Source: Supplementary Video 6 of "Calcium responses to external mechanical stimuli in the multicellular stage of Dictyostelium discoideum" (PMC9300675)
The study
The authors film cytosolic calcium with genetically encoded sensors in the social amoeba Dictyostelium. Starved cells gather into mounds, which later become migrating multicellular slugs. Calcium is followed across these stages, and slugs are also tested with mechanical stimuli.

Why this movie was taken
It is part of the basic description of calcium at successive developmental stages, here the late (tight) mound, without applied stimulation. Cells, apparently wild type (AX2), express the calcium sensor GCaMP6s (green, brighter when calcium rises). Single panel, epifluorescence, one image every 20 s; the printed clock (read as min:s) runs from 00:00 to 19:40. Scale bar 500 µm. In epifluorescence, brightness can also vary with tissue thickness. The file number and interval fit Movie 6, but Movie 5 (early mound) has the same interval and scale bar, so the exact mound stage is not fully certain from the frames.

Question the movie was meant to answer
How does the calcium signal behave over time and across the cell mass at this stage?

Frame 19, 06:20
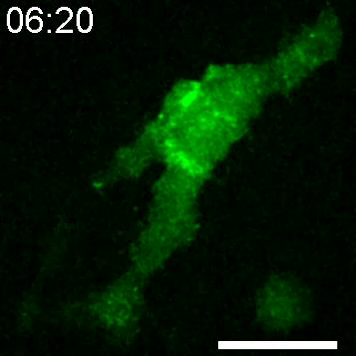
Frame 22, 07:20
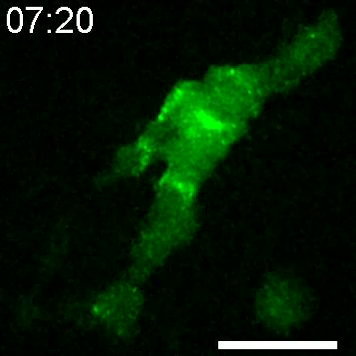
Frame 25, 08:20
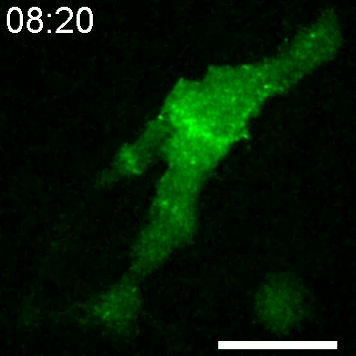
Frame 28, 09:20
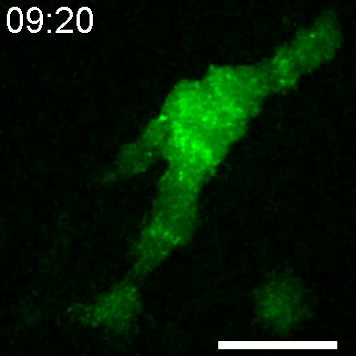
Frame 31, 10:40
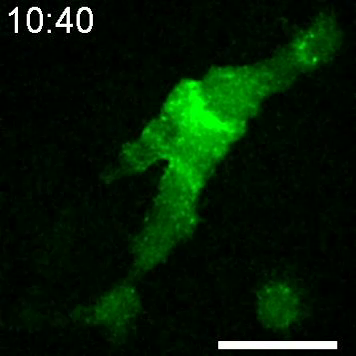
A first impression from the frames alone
Central mass switches from closed rings about 5 minutes apart to one-sided bars 3-4 minutes apart, possibly by re-entry of a broken wave. Seen: the first round is a closed expanding ring (00:00-01:00) and the second a nearly closed ring that opens on the upper-stream side (05:20-05:40). Around 06:00-06:20 small bright fragments remain inside, near the opened end. The next bar appears beside them at 06:40-07:00. Later rounds (10:40, 14:20) begin as bars with a sharp edge facing the upper stream, a brighter junction side and a shorter interval. Known: a broken excitable wave can curl back into recovered tissue, and re-entry often runs faster than a pacemaker. Inference: the second ring broke and its free end seeded the later rounds, so the change in period and the one-sidedness could share one cause. No full rotation is visible, so a faster pacemaker with asymmetric recovery also fits.

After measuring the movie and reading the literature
Calcium waves stop leaving the mound centre upstream
In one slime-mould mound, calcium waves first spread outward from a spot in the middle, while the next three enter from the upstream side and sweep across one way; whether this is a second source or a broken wave turning back on itself cannot be told.

First, what is undecided: the movie cannot tell whether the second ring broke and re-entered. The proposed phase test finds an opposite-sign pair of singularities lasting 280-420 s with opposite angular slopes around them, but two- and three-source simulations without any rotation give tracks just as long (36 runs). The frame at 05:00, just before the event, is missing.

What is seen, in one mound: a closed calcium ring at 00:00-01:00, a second ring that opens upstream by 05:40-06:00, a bright spot inside it at 06:00 well above noise, and later one-sided bars. The second round was already one-sided at 03:40-04:20, before the supposed break.

The rhythm did not switch where the waves start. Downstream gaps run 300, 220, 200, 220 s, but at the origin they are 220, 200, 240, 180 s from 03:00, with about 4 min extrapolated before that from ring 1's size and growth. The paper's Fig. 1d plots the downstream shortening without discussing it. I had explained the long first gap by a slow second ring; measuring ring 1 refuted that.

What does change is direction. In the upstream half of the core, round 2 travels away from the centre, while rounds 3, 4 and 5 (3 of 3) travel toward it; round 1 and round 6 could not be fitted. In the centre itself rounds 2-5 all run toward the lower stream at 62-79 um/min. Waves coming from one side would give bars with no upstream-going half.

Several results weaken this. Only 2-3 of 6 lines per round show a clear upstream-first order, and my original kymograph line is not among them, so the far neck is not established as the source. Round 3 is the poorest fit, and round 4 has two peaks at the old origin. A wave curling back would reverse direction as well. The spot follows the nearest arm too quickly for conduction over about 100 um, and lies beside the meeting point with an upstream wave, which favours wave entry or collision, but at 20 s per frame that is weak.

Open arcs and long-lived singularities also occur in Movies 5 and 8 (2 of 2), the full switch in neither. Rotating and top-to-bottom mound waves are published for cAMP in PMC6345914, and wave breaking on collision with an asymmetric wave in PMC10027319. What is left as new is a within-movie change of wave entry in a single mound: a new case of a known kind, cause untested.

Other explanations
RE-ENTRY FROM A BROKEN WAVE (about 25% for one or two turns; about 5% as cause of all later rounds).
For: an opposite-sign singularity pair, (-) from about (210,115) to (181,120) for 280-320 s and (+) from (222,112) to (241,119) for 380-420 s, stable over three settings; opposite angular slopes at about 4-10 min; arms of ring 2 curl upward; re-entry also predicts the reversed direction.
Against: non-rotating controls gave longest tracks of 220-520 s (24 runs, two sources) and 380-620 s (12 runs, three sources), so the pair is not diagnostic; the (+) sits at the tissue edge; no period step at the origin; the spot lies about 100 um from the arm and peaks one frame later, about 5 um/s, against about 1-1.3 um/s for the waves (the frame before is interpolated, so weak); the (-) ends by about 09:20-09:40, before the clearest bars.
FIXED CENTRAL PACEMAKER WITH ASYMMETRIC RECOVERY (about 12%).
For: strong rises recur near (211-226,113-116) at 03:00, 06:00-06:40 and 09:40; round 4 has an early peak there.
Against: travel in the upstream half is toward that site in 3 of 3 later rounds; one-focus controls gave at most 160 s tracks in 12 runs (one earlier run reached 220 s, in a track that starts at frame 0).
OPTICAL OR THICKNESS ARTEFACT (under 3%): fronts move over nearly stationary tissue; the paper's iplA- cells lack the oscillation.
These need not be exclusive; the remainder is unassigned.

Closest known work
Nearest: PMC6345914 (opened by passages). cAMP waves rotate in loose mounds and run top-to-bottom in tight mounds 'with geometrical changes'; periods 2.47 and 4.70 min. Same: wave geometry changes across mound stages. Left as new: a change seen within one 20-min calcium movie, with reversal of direction in part of one mound.
PMC10027319 (opened by passages): breaks occurred only when an oncoming wave met an asymmetric light-evoked wave; rotation period falls from 5.5 to 3.5 min. Same: collision with an asymmetric wave. Differs: aggregation stage, cAMP, optogenetic trigger.
PMC6478855 (opened by passages): periodic cAMP waves in mounds and slugs, multi-armed spirals in a tgr mutant. It cites Siegert and Weijer 1995 on spiral and concentric waves in mounds (title only, not opened).
PMC6408547 (abstract only): centres arise in denser areas.

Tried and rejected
Withdrawn from my first version: 'ring 1 travelled at about 140 um/min, so ring 2 was slow'. Measured radius growth is 42-50 um/min, so the 300 s first downstream gap is not explained by a slow ring 2; an upstream displacement of the round-2 origin is possible but untested.
Narrowed: 'the neck takes over, continuously at one speed'. A check supports entry from the upstream side, not the far neck.
Phase singularities as proof of re-entry: rejected, although the tracker recovers an implanted spiral for 1,200 s (4 of 4 runs).
Movies 5 and 8 as singularity-free controls: rejected, tracks up to 340 and 480 s.
A check 'focal', 'focal+neck' and 'two indep' controls came out identical (ineffective seed); redone in a check. Derivative and delay phases were too noisy. A check returned nothing.
My idea that every bar starts at one fixed central spot: not supported for rounds 3-5.

